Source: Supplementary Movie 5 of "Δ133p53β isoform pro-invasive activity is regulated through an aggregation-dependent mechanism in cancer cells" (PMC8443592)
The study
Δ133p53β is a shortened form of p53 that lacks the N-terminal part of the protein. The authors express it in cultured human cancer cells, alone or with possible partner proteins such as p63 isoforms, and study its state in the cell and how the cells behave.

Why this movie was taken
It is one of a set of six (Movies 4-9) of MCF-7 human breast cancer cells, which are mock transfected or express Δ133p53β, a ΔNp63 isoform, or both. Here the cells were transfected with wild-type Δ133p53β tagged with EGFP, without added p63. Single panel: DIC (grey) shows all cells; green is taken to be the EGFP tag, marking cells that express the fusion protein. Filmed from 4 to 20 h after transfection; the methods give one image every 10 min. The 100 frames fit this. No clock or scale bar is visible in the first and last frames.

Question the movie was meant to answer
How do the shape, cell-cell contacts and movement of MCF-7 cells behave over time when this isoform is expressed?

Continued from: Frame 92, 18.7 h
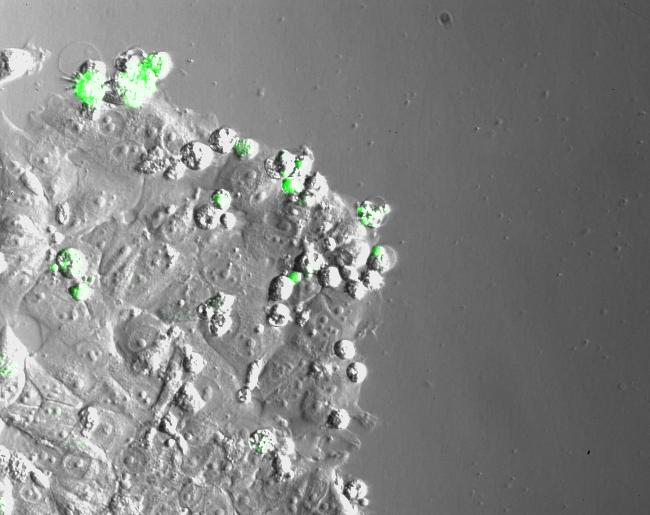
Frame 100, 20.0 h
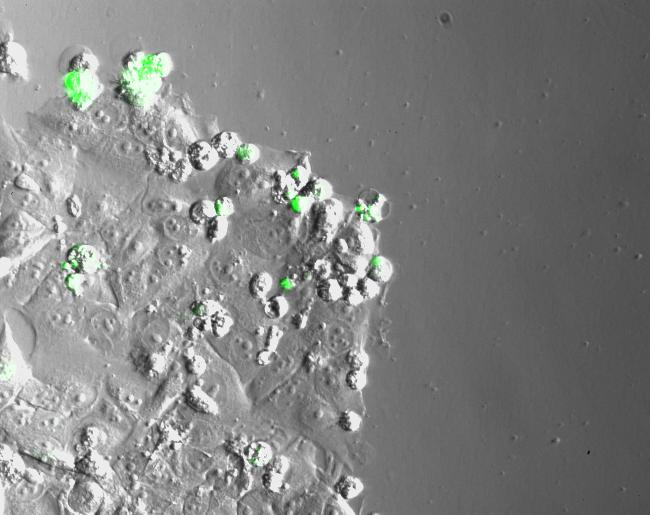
The island ends cohesive, with most flat cells spread, one small bare-looking opening deep inside, and its rounded Δ133p53β-EGFP cells still failing to recover. The tip ball touches the pair at 19.2 h, then separates and loses its bristles by 19.5 h, probably as retraction fibres detach; it stays against the sheet. The vacuolated rim ball again inflates a large clear compartment by 19.8 h that crowds its label to one side, and the bubble-bearing cell below it keeps its label at one pole, consistent with failing volume control in dying cells. The fragmented mass deeper in stays lobed and beaded.

Between 18.7 and 18.9 h unlabelled rim cells wrinkle, then bunch into thick bodies, so contraction is not confined to labelled cells. A faint labelled strand inside gathers against a granular clump after 19.2 h, probably a retracting process. Weak label also strengthens over one cluster cell, through late expression or overlap.

Over 16 h, no labelled cell in view is seen crawling away. Expressing cells mostly round, bleb or fragment. The mock-transfected island of Movie 4 spreads much more over the same hours, but without an EGFP-only control, toxicity and isoform effect cannot be separated.

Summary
MCF-7 cells live here as a cohesive epithelial island, where adhesion spreads the flat cells and cortical contraction can pull them off the substrate. Δ133p53β-EGFP begins in about three places at 4.0 h; the labelled share of the island rises from about 1% to 4% by 7.4 h, then holds near 3–4%, with further cells switching on until at least 16.9 h. The brightest exposed cell withdraws by 4.8 h, leaving retraction fibres. A neighbour spreads along the rim at 7.2 h but has rounded by 8.0 h, and a rim spindle rounds by 10.0 h. Dimmer interior positives stay in the sheet longer and some stretch at 12.2–13.2 h. One becomes a lobed mass at 15.0–15.8 h that buds off a sphere by 17.7 h and then sheds beads. Rim positives bleb, vacuolate or balloon, and most do not respread. Unlabelled cells also contract, but at least seven round smoothly, become two-lobed or two bodies and flatten (at 5.9, 7.6, 10.5, 10.9, 11.6, 16.1 and 16.9 h), probably dividing. Spread cells cover the free-edge gap by 18.2 h. At 20.0 h the sheet is cohesive, with rounded positives on it or along its rim.

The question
The movie answers this partly. In shape, most clearly visible expressing cells go from spread or elongated to round, blebbing or lobed (4.0, 8.0, 15.8 and 20.0 h). Contacts are reduced but not abolished: the chain of three at the tip breaks by 7.6 h, re-forms by 13.1 h and breaks again by 15.8 h, yet its cells stay against the island. Movement is mostly displacement with, or along, the sheet; no labelled cell in view crawls away. Elsewhere, Δ133p53β made MCF-7 cells invade collagen after 48 h (PMC5067115), later and in a different matrix. In the mock movie the island grows from about 45% to 66% of the field and rounded cells there also divide and respread; here coverage barely changes (about 44% to 46%), although the island is cut off by the field edge. Rounded, blebbing cells also accumulate in the ΔNp63α movie, so they are not unique to this isoform. One field per condition and no EGFP-only control leave cause open, and dim expression may escape the display threshold.

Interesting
1. The label changes from smooth, nuclear-looking ovals with nucleolus-like gaps (13.2 h) to patchy or one-sided signal in rounded cells (15.8, 20.0 h). The protein may be relocating or clumping: in H1299 cells it aggregates once expression exceeds what chaperones can hold (PMC12422735). Rounding and vacuoles could equally crowd it. Confidence is low. Confocal imaging with nuclear and membrane markers, FRAP and solubility assays could test this.

2. Some rounded cells inflate large, nearly clear bubbles (15.3–15.8, 17.4 h), including at least one positive cell, and a positive rim ball swells at 19.8 h. This suggests lytic death or secondary necrosis after apoptosis. I am moderately confident that these cells are dying, but not of the route. Annexin V, a membrane-impermeant dye and caspase inhibitors would separate the routes.

3. Rounding has two outcomes: unlabelled cells that round smoothly often double and rejoin the sheet, while labelled ones stay round on it or at its rim (16.1–17.1, 20.0 h), as if extruded but not released. No clear division of a labelled cell is seen, but so few are labelled that this may be chance. Confidence is moderate for the pattern and low for extrusion. A histone marker, E-cadherin and actin reporters with z-stacks, plus ROCK inhibition, could test it.

